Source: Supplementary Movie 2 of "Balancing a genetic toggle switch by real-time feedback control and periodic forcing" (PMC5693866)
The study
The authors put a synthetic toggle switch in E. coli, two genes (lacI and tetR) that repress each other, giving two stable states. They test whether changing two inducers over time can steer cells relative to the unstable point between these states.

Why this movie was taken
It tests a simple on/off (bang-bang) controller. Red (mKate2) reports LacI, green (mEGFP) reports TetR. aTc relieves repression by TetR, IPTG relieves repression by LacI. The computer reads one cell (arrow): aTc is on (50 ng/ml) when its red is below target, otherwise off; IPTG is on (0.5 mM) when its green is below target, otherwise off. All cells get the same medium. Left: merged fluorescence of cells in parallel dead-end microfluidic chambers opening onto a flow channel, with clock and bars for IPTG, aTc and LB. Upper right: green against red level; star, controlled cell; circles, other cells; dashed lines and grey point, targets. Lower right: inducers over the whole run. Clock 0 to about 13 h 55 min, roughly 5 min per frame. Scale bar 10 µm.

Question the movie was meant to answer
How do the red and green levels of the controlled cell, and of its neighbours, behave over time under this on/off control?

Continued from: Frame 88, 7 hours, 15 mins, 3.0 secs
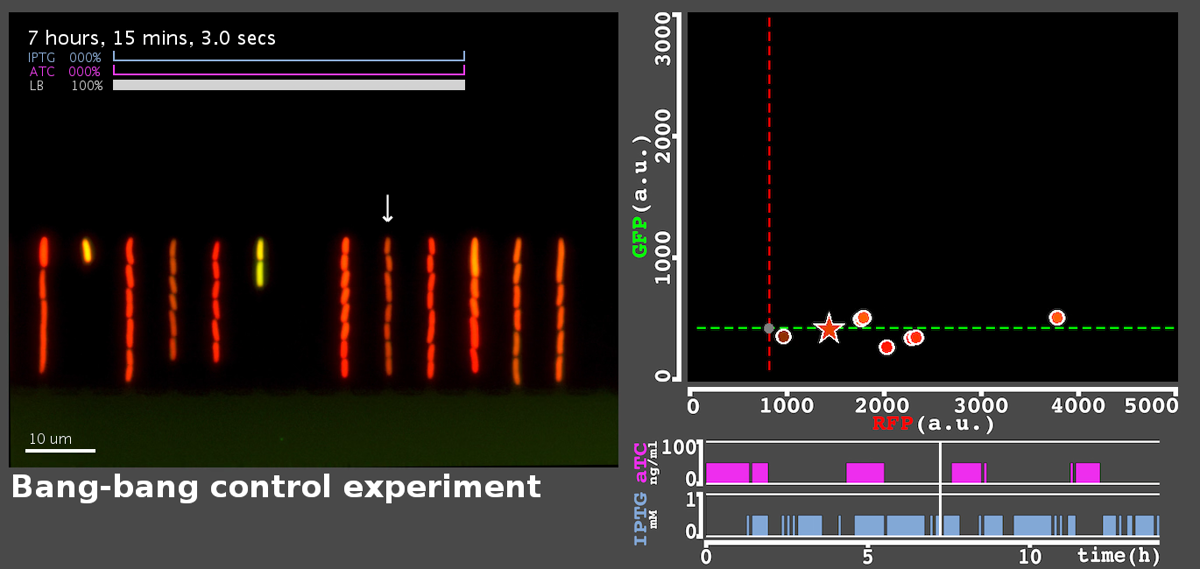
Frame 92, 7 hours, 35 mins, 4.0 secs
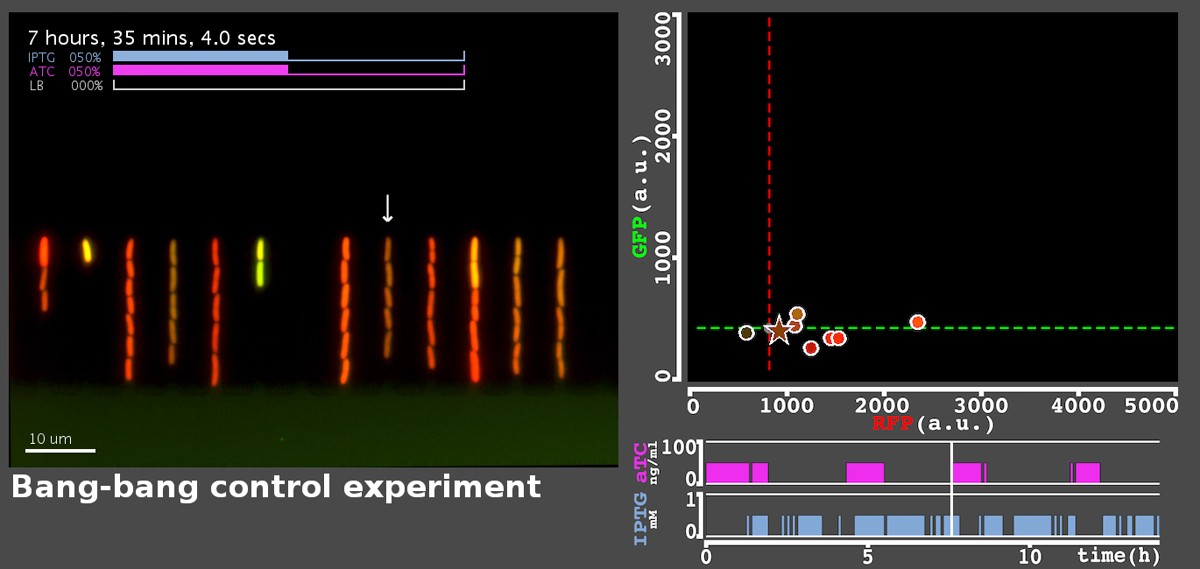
The circuit is draining LacI by growth, with lacI apparently almost silent. The controlled cell's mKate2 falls from about 1,430 to 920, losing about 11% every 5 min, and every neighbour also loses about 35–40% in 20 min. That shared halving time is about 30 min. The columns grow by about 9% every 5 min, doubling in 38 min, so dilution explains most of the loss, and something small such as bleaching or plot smoothing may account for the rest. Shared dilution preserves the roughly fourfold spread, now about 600–2,350, so one cell is already below target while the brightest is still far above.

IPTG, on again from 7 h 20, keeps mEGFP nearly flat, about 400 in the controlled cell. With such dilution, a flat level needs continuing synthesis, so tetR is active but only replacing what growth removes.

aTc returns at 7 h 35, slightly before the displayed mKate2 crosses its target; no response is visible yet.

Growth pushes the controlled cell's outermost relatives into the channel, where they are lost, and the end column abruptly loses most of its cells. The two mEGFP-rich cells still do not elongate, which fits arrest.

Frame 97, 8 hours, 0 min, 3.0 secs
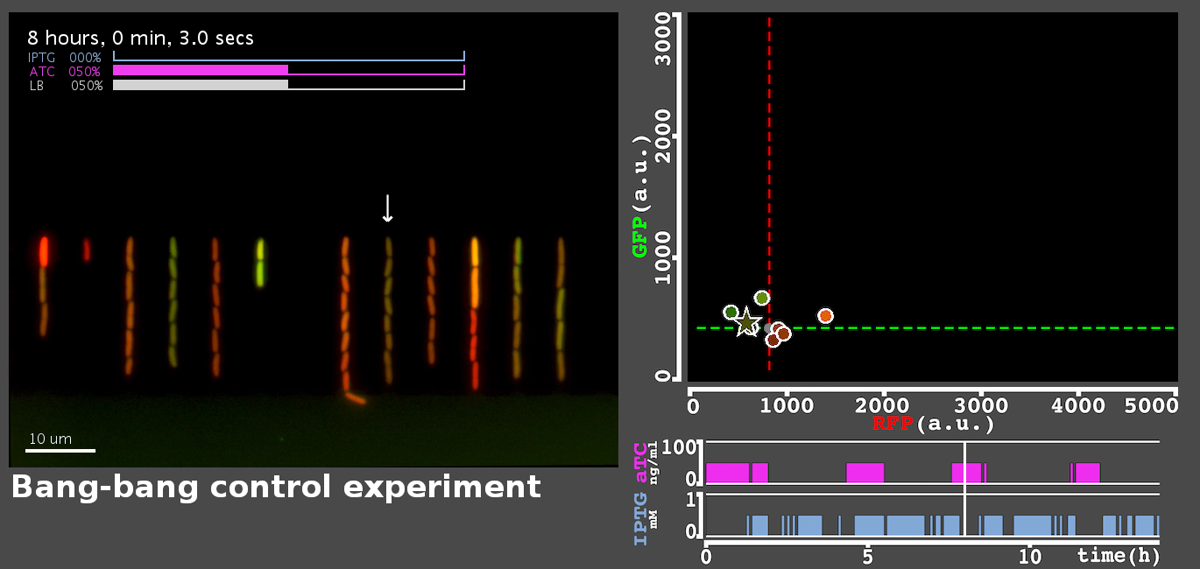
The circuit is in the lag after aTc returns: lacI is probably reawakening, but growth still removes mKate2 faster than it matures. The controlled cell falls from about 920 to 590, below target, and neighbours end at about 420–1,400. Losses shrink from about 11% to 6–7% per 5 min in both the controlled and brightest cells. The columns still grow by about 9% in that time, so slower growth does not explain it, and this is probably the first hint of new mKate2.

TetR production gains ground despite aTc, because aTc disarms TetR protein without blocking tetR, and LacI is now scarce. mEGFP rises in the controlled cell from about 400 to 470, and in neighbours too, most clearly in those low in mKate2. IPTG stops by 7 h 50, as the rule requires once mEGFP passes target.

One short, isolated cell at a closed end abruptly loses mEGFP around 7 h 45, keeps mKate2, then dims and shortens. Dilution cannot do this without growth; it is probably dying, with leakage or internal acidification. The mEGFP-rich pair remains unchanged.

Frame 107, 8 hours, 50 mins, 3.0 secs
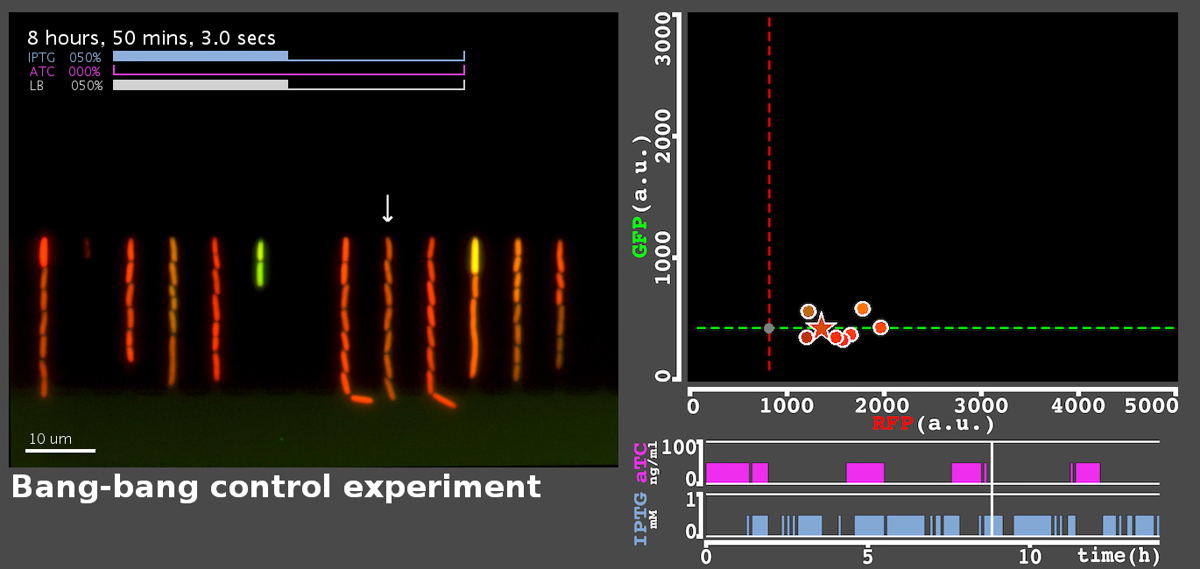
The circuit swings back toward LacI, with the same lag as before: the controlled cell's mKate2 bottoms near 550 at about 8 h 15, some 40 min after aTc returned. It then climbs to 1,350, nearly doubling in the last 15 min. The earlier slowing of losses therefore did foreshadow new mKate2. aTc ends after 8 h 35, apart from a brief gap, yet mKate2 keeps rising, probably through residual aTc, ongoing LacI synthesis and mKate2 maturation.

mEGFP peaks near 490, then eases to about 430, too little loss for dilution alone, so tetR is probably still active. IPTG, continuous from 8 h 35, helps by disarming LacI.

All neighbours now pass the mKate2 target, reaching about 1,200–1,970. Their spread narrows from over threefold to about 1.6-fold, unlike the last aTc pulse: similar new synthesis probably outweighs inherited differences.

The isolated mKate2-only cell fades further, supporting leakage and death, while the mEGFP-rich pair still does not elongate.

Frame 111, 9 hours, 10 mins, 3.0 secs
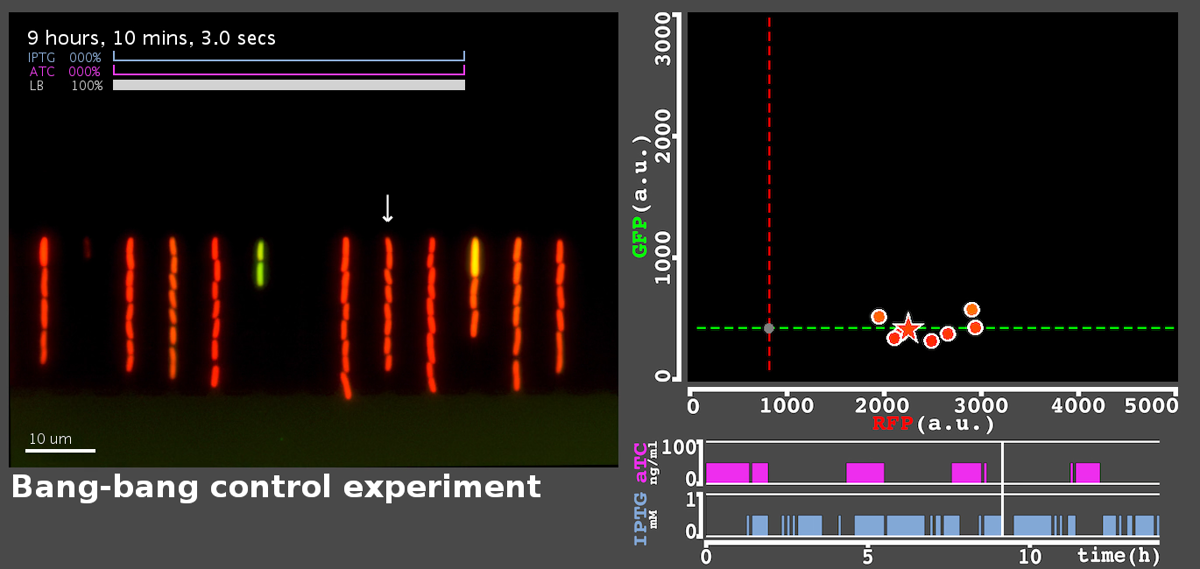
The circuit pushes further into LacI dominance, with no aTc supplied for about half an hour. The controlled cell's mKate2 climbs from about 1,350 to 2,250, passing its previous peak near 1,830. Its gains stay near 200–260 every 5 min, without the clear slowing seen late in earlier overshoots. Because growth is also removing mKate2, true production must be larger still, so lacI is probably active well beyond what maturation alone would supply.

tetR is not shut off either: mEGFP stays near 420–430, whereas dilution at the earlier rate would leave roughly 270. IPTG, on until it stops at 9 h 10, probably sustains this by weakening LacI, but TetR is not yet turning lacI down.

Neighbours rise together to about 1,950–2,940 and keep their narrow, roughly 1.5-fold spread, which fits similar synthesis across cells.

Beneath a closed-end cell rich in both reporters, a filament reaches the channel, then loses its outer part. Its upper neighbour barely changes length, so the two probably grow differently. The mEGFP-rich pair remains unchanged.

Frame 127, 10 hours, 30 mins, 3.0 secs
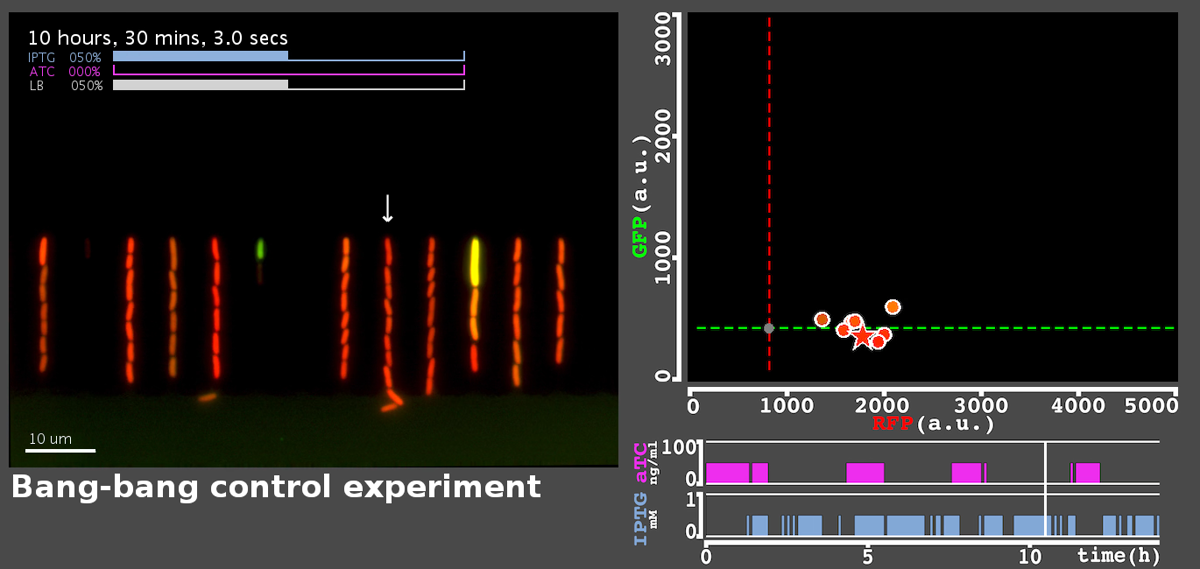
The circuit turns back from LacI dominance about an hour after aTc was mostly withdrawn. The controlled cell's mKate2 peaks near 3,050 at about 9 h 35, its highest yet, then falls to about 1,780. Its losses steepen from about 4% to 8% per 5 min, as expected if lacI shuts down gradually until growth dilution dominates. Residual aTc has probably been diluted, letting TetR act again.

IPTG resumes by 9 h 35, yet the controlled cell's mEGFP dips from about 430 to 330 and recovers only to 350. Abundant LacI probably still restrains tetR, but dilution alone would remove far more, so some synthesis continues.

Neighbours turn together, from about 2,500–3,900 mKate2 to 1,360–2,100, preserving their 1.5-fold spread, as shared dilution would.

In the mEGFP-rich pair, the lower cell loses most of its mEGFP between 9 h 55 and 10 h 10, leaving a faint remnant. Without visible growth, this suggests leakage and death. Its partner keeps its mEGFP but loses more than half its mKate2 without elongating, so bleaching or breakdown, not dilution, probably removes it. Normal columns keep growing and shedding cells.

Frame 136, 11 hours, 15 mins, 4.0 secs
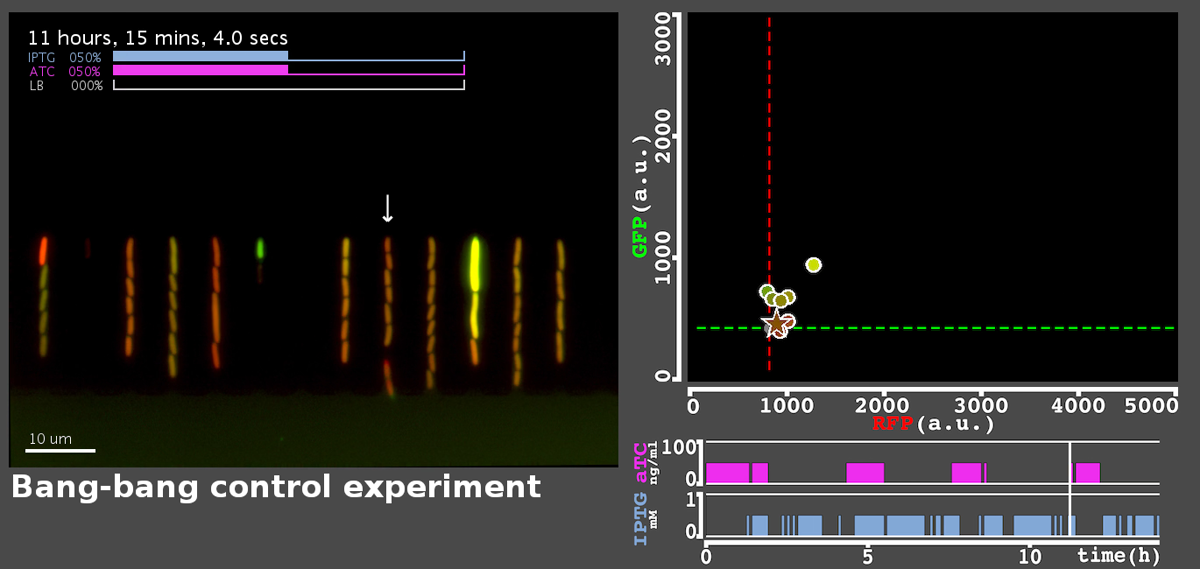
The circuit swings back through the balance point as growth drains LacI and tetR escapes repression. The controlled cell's mKate2 falls steadily from about 1,780 to 890, some 7–8% every 5 min. This halving in 45 min is slower than the earlier 30, although the columns still grow by about 9% every 5 min. Growth has not slowed enough to explain it, so lacI probably still leaks a little.

tetR now makes more than growth removes: the controlled cell's mEGFP rises from about 350 to 460, although IPTG is mostly off between 10 h 50 and 11 h. Falling LacI probably drives this. Neighbours' mKate2 drops together to about 800–1,280, but their mEGFP separates: one group stays near 400–470, others reach 640–720, and one reaches 940. Small differences in remaining LacI could be amplified here. IPTG and aTc resume by 11 h 10 and 11 h 15 with both displayed reporters slightly above target, another mismatch.

In one chamber, the closed-end cell keeps its mKate2 and barely elongates while cells below shift toward mEGFP. It has probably stopped growing, so it no longer dilutes its reporter.

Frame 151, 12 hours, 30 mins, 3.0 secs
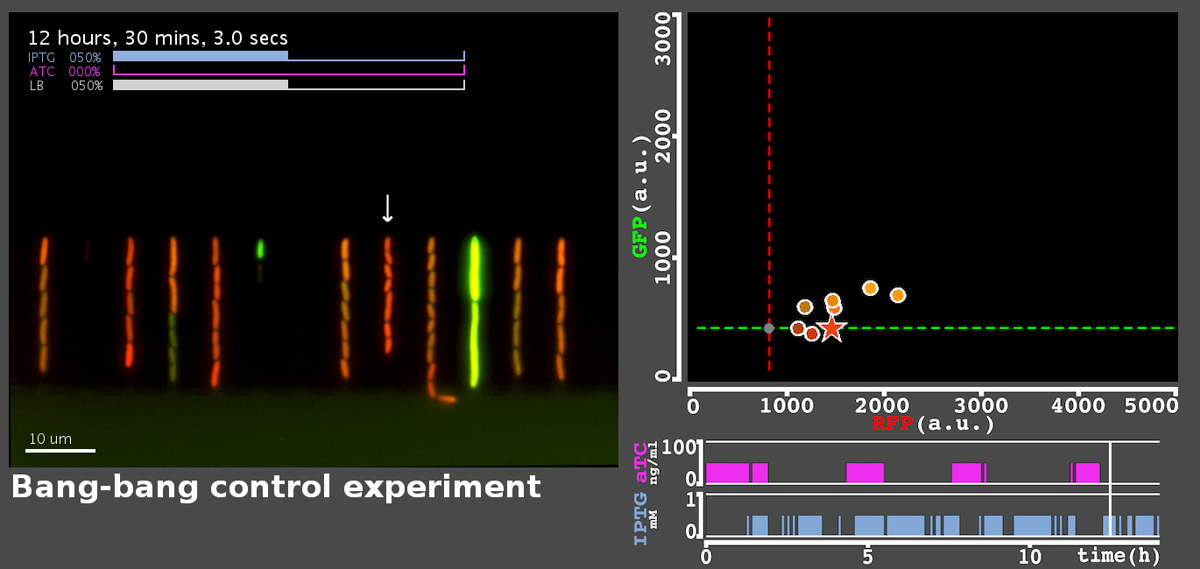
The circuit repeats its trough and rebound toward LacI, this time with IPTG absent through most of the aTc pulse. The controlled cell's mKate2 falls from about 890 to 570 by 11 h 40 and stays there to 11 h 50, as new synthesis probably balances dilution. It then climbs to 630 by 12 h 05 and 1,460 by 12 h 30, rising on after aTc stops.

tetR crests meanwhile: the controlled cell's mEGFP peaks near 510, then eases to 420, too little loss for dilution alone, so some TetR is probably still made. IPTG returns by 12 h 20, as mEGFP nears target. Neighbours follow, to about 1,100–2,140 mKate2, but one accelerates early, and mEGFP differences persist.

Siblings also diverge: in one chamber the outer cells stay mEGFP-rich while those nearer the closed end gain mKate2. The very mEGFP-bright closed-end cell elongates slowly without dividing, so it is not arrested.

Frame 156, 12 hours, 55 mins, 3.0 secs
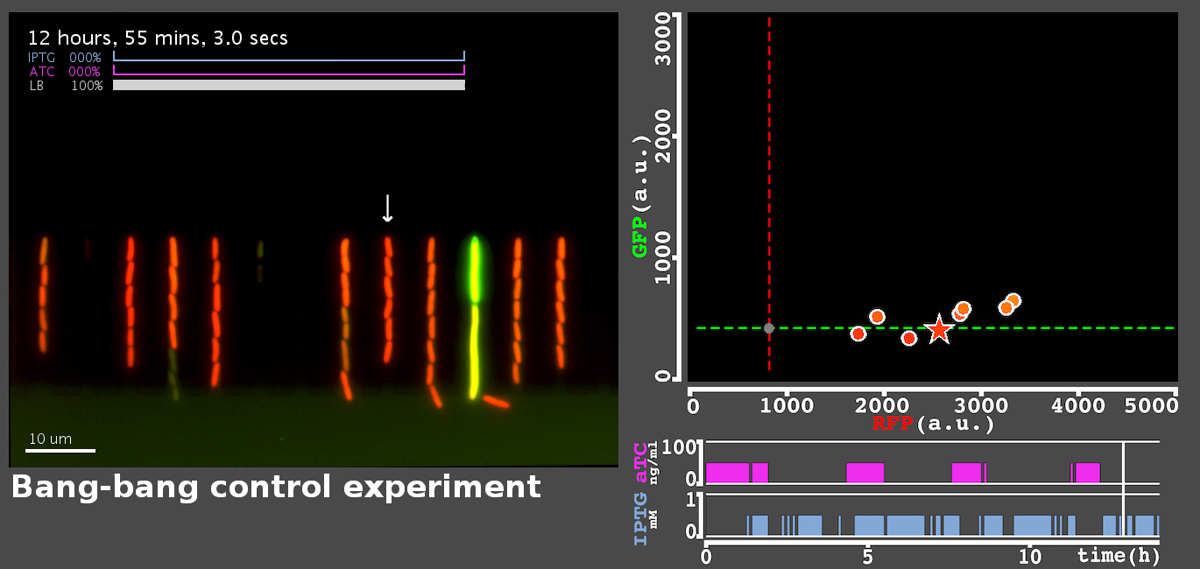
The circuit again overshoots into LacI dominance, though no aTc has been supplied for about 45 min. The controlled cell's mKate2 climbs from about 1,460 to 2,570, three times its target. Growth alone should have removed about a third, so lacI is probably still being expressed strongly. Later gains are mostly smaller, so production and dilution may be approaching balance.

tetR holds its ground: the controlled cell's mEGFP stays near 410–420, where dilution would leave under 300. IPTG flickers on and off as mEGFP hovers at target, too briefly to visibly favour TetR. Neighbours rise in parallel to about 1,730–3,320 mKate2; the mEGFP-richest slip from about 750 to 650.

The surviving partner of the mEGFP-rich pair loses nearly all its mEGFP between 12 h 40 and 12 h 50, as its neighbour did. With no visible elongation, dilution cannot explain this; leakage and death probably can. In another chamber, growing mKate2-rich siblings push mEGFP-rich outer cells toward the channel, removing that minority.

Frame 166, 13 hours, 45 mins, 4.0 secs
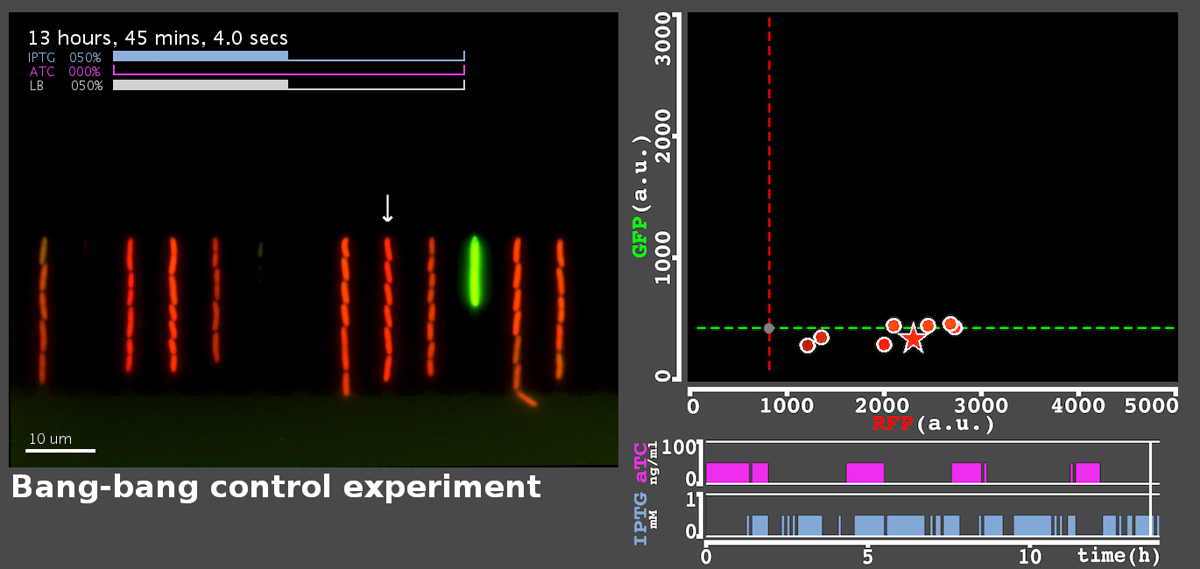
The circuit turns back from LacI dominance more than an hour after aTc was withdrawn. The controlled cell's mKate2 climbs from about 2,570 to 3,000 by 13 h 20, close to its highest peak, then falls to about 2,300, with losses steepening from 5% to 8% per 5 min. As in earlier cycles, TetR is probably regaining control of lacI as residual aTc is lost, so dilution takes over. The cells lowest in mKate2 turn first, near 13 h 05, and end at about 1,210–1,350; the others end at about 2,000–2,730.

tetR is losing ground: mEGFP slips from about 410 to 340 in the controlled cell and in neighbours too, although IPTG is continuous from about 13 h 20. Dilution alone would remove over half, so some TetR is still made, but abundant LacI probably limits it.

The mEGFP-bright filament slides into the channel with little elongation and is gone by 13 h 45, probably swept away. The closed-end cell above it barely lengthens, so its growth may be stalling. Growing mKate2-rich siblings have expelled the last mEGFP-rich outer cells elsewhere.

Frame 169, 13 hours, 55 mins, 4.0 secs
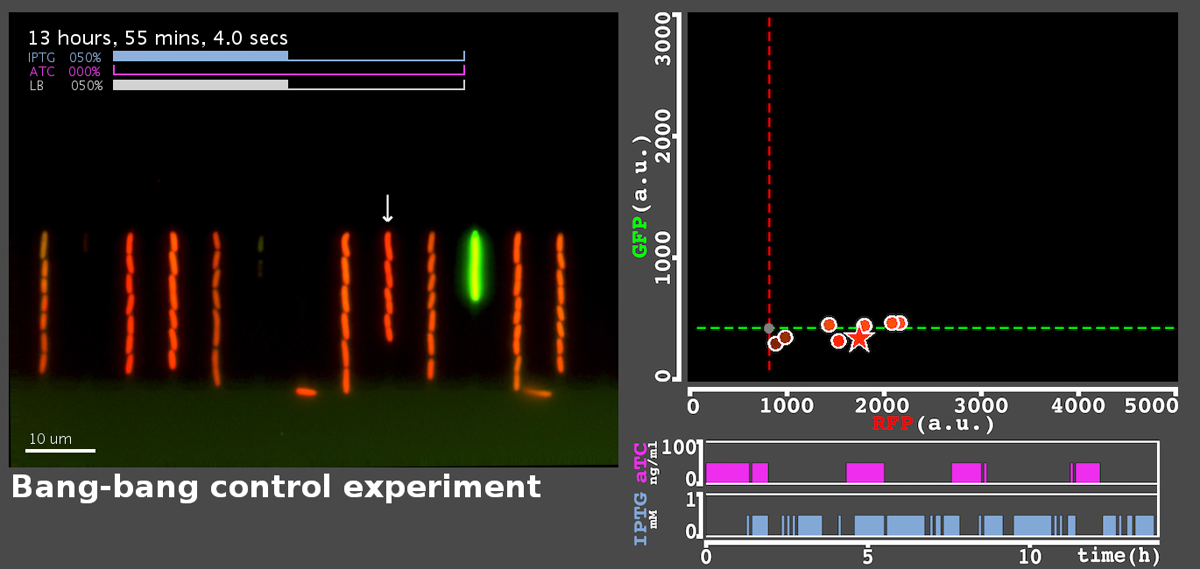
The circuit ends partway through another descent from LacI dominance, with growth draining mKate2 and little sign of new LacI. The controlled cell falls from about 2,300 to 1,740, and neighbours from 1,210–2,730 to about 870–2,160. The last drop appears without a new image or clock time, so I would not calculate a final rate from it. The controlled cell's mEGFP stays near 340, so tetR probably still offsets dilution, despite a pause in IPTG at 13 h 50 that the displayed mEGFP does not justify. The controlled cell's column abruptly loses its outer relatives, too fast for growth alone, so flow probably carried them off. The mEGFP-bright closed-end cell does not lengthen, supporting stalled growth.

Over the whole run, the controlled cell never rests at the balance point. After the initial switch its mKate2 swings between roughly 400 and 3,050, with peaks 2 h 40 to about 4 h apart, while mEGFP varies only between about 290 and 510. Delayed responses probably cause each overshoot. Most plotted neighbours turn in near synchrony under the shared inducers, though differences between cells persist.

